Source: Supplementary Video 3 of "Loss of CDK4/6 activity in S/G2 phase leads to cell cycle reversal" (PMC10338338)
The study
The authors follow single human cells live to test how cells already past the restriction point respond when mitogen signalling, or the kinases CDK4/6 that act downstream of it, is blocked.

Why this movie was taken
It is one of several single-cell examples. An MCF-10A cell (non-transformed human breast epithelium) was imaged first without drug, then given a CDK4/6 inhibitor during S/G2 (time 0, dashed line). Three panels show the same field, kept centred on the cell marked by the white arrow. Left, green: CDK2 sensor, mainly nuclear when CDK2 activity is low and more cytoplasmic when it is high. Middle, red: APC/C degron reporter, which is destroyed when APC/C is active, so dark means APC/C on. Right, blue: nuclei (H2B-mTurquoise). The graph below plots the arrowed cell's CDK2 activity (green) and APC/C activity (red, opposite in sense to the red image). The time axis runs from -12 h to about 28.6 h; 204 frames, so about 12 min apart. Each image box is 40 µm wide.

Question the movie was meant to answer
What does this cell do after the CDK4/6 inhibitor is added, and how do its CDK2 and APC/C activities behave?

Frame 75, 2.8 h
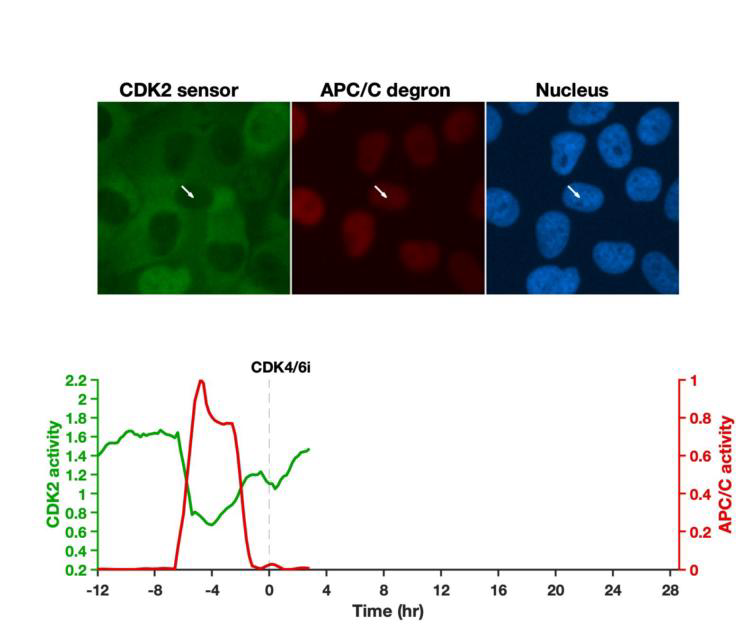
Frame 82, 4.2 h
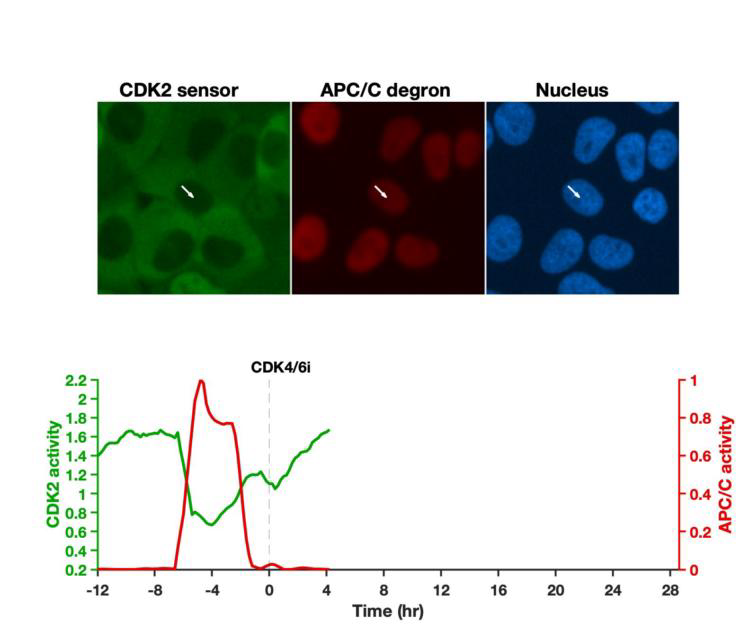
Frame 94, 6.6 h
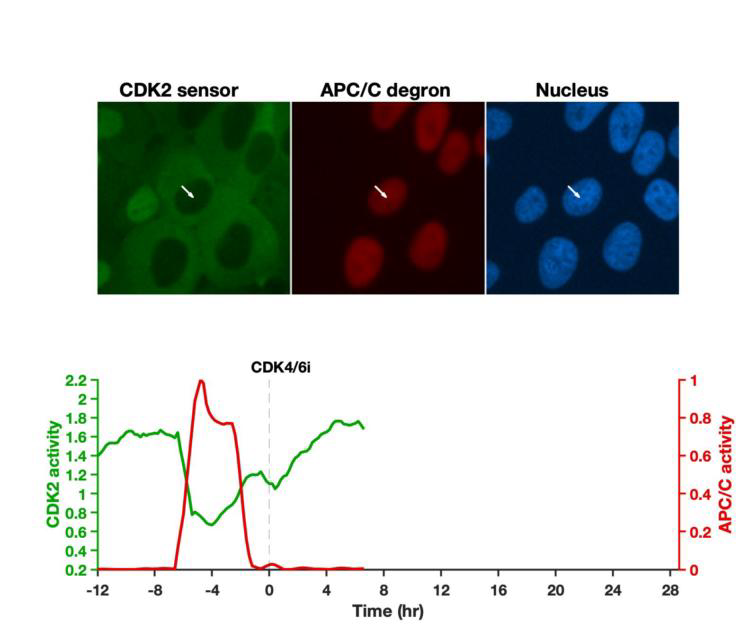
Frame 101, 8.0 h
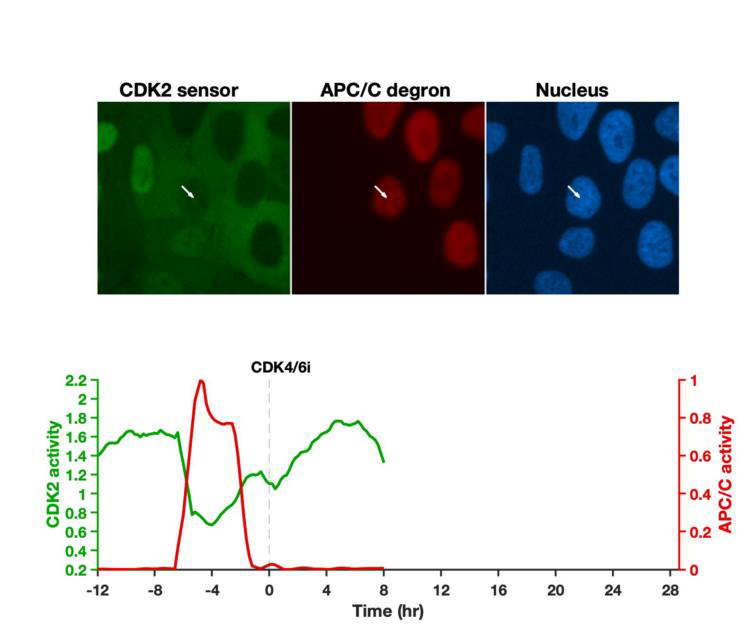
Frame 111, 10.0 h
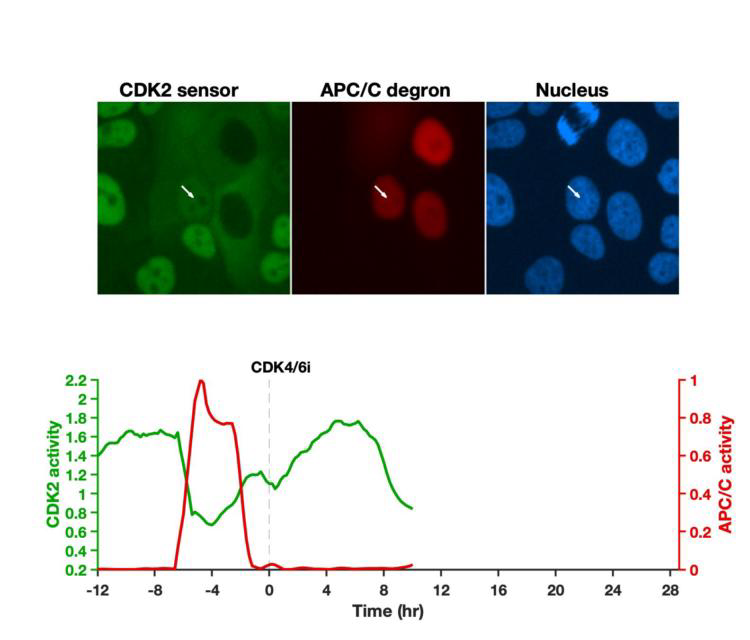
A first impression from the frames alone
Two adjacent reporter-positive cells meet opposite fates, and the one that divides keeps CDK2 high hours after the arrowed cell loses it. Seen: provisional tracking across the contact sheets places this neighbour near the arrowed cell from about 2.8 h, already holding degron reporter. Around 8.8 to 10.0 h both nuclei hold reporter, but the neighbour still excludes the CDK2 sensor while the arrowed nucleus has evened out. The neighbour then condenses by 12.0 h and divides, long after the arrowed cell's CDK2 began falling at 6.2 h. Inference: a race to mitosis with one shared CDK2 decay clock does not explain this pair easily. The start of CDK2 decay itself probably differs between cells, for example through p21, inherited cyclin or E2F output, or drug exposure. This neighbour is also a useful internal comparison under the same drug in the same field.

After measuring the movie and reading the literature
Neighbour divides under drug; marked cell exits
After a CDK4/6 inhibitor was added, all seven neighbouring cells that could be followed reached mitosis while the one marked cell lost CDK2 activity without dividing, which fits the race between mitosis and a highly variable exit time that the paper itself measures in hundreds of cells.

What could not be tested comes first. Nothing in this movie measures cyclin A2, p21, DNA content or drug level in a cell, so why the arrowed cell failed and its neighbour divided is inference. The neighbour's own decay time is also unknown, since mitosis ends the measurement, and repetition in other movies was looked for only by eye in sampled frames.

The contrast itself is real. The neighbour, N, is one continuous cell from frame 75 to 123. From frame 102 to 120 its raw cytoplasm-to-nucleus CDK2 ratio stayed near 1.5-1.7 while the arrowed cell fell from 1.15 to 0.66. N entered mitosis at 12.0 h and one daughter stayed in view. Two corrections apply. N was over half a panel away at 2.8 h and came alongside only around 9-10 h. And in my raw ratios the two cells do not differ at frame 96; they part from about 8 h.

N is not special. Of eight reporter-positive cells followed to a fate, seven entered mitosis between about 5 and 12 h and only the arrowed cell exited; two others left the field. The arrowed cell was picked by the authors as an exit example, so this is not a rate.

The refutation offered, that N had switched off APC/C well before the arrowed cell, is not supported but not fully closed. N is unseen before frame 68; its reporter rise points to a similar or later time, with an error of about 1.5 h when the method is checked on the arrowed cell. T1 and T2 are firmer: still at baseline reporter at drug addition, both divided.

So one fixed decay clock shared by all cells does not fit these eight. The paper already says so. It measures a narrow mitosis clock and a broad, independent exit clock, and reproduces the exit fraction from their spread. Its heat maps hold dividing and exiting cells at the same time since S-phase entry. Cyclin A2 at drug addition predicts fate, in U2OS. A referee remarked on the variable exit clock.

Slower S/G2 in the arrowed cell remains possible: it has the lowest H2B content and slowest reporter rise of the six main cells, but a reporter-negative cell scores higher on H2B, so the measure is unreliable. S-phase entry and division under CDK4/6 inhibition are also known from PMC7576148. A real observation, with its location misread, already explained by the source.

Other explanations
1. N shut off APC/C much earlier and simply got to mitosis first (the stated refuter). Against: N's extrapolated onset is similar to or later than A's, and its CDK2 was still rising at f72-84 (0.91 to 1.68); T1 and T2 are clearly later than A and divide. Not excluded: N is unseen before f68 and the fit has a 1.5 h error in A. About 0.08.
2. A was slowed in S/G2 (replication stress, p21) and so lost. For: A has the lowest H2B area x intensity of the six main cells at f84-94 (124k; N 135k, R 148k, L 154k, T1 162k, T2 169k) and the slowest reporter rise of the six (about 6 units/h; others 8-13). Against: the always reporter-negative cell x88 gives 145k, above A and N, so this is not a usable DNA-content measure; reporter slope depends on transgene level. Compatible with the main explanation; about 0.25 as a contributor, untested.
3. Unequal drug exposure. Against: same well, and N's daughter became CDK2-low (0.42 by f134), as expected under drug. Drug level per cell was not measured. About 0.03.
4. Mistaken identity or segmentation artefact. Against: N followed by eye and by tracker f75-f123. About 0.03.

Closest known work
PMC10338338 (source; opened, checks, read in part): same result at population scale, with mechanism. Left as new: only that one pair of neighbours in one field shows it.
PMC7576148 (opened in passages): with CDK4/6 acutely inhibited, including at 3 uM palbociclib, a fraction of cells still inactivate APC/C, enter S phase and eventually divide. Same: cells at the S-phase boundary proceed under drug, as T1 and T2 do. Differs: the question is G1 entry, with longer delays, not exit from S/G2.
PMC9546874 (abstract only; the attempt to open it failed because calls had run out): rapid CDK4/6 inhibition reverses entry until CDK2 is high. A lead, not a test.
PMC8184839 (abstract only): CDK4/6 inhibitors free p21 to inhibit CDK2. A lead, not testable here.

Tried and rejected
First crops cut off the top half of the panels, and readings from them were discarded. Straight-line dating of APC/C inactivation was checked on A, came out 1.5 h too early and window-dependent, and is kept only as a rough order. The 85%-of-peak test put N's fall (f93) before A's (f100); rejected because N's peak came from edge frames and the ratio recovered, but it means the decay-onset comparison rests on f99 onward. H2B content as a DNA measure failed: a reporter-negative cell scores above A. Reporter slope as a cause of exit was not accepted. The apparent sister of A (track 45) leaves the field at f48, before drug, so the best-matched comparison cannot be made. My first draft counted five dividing neighbours; two edge cells (100, 106) were left out and are now included.

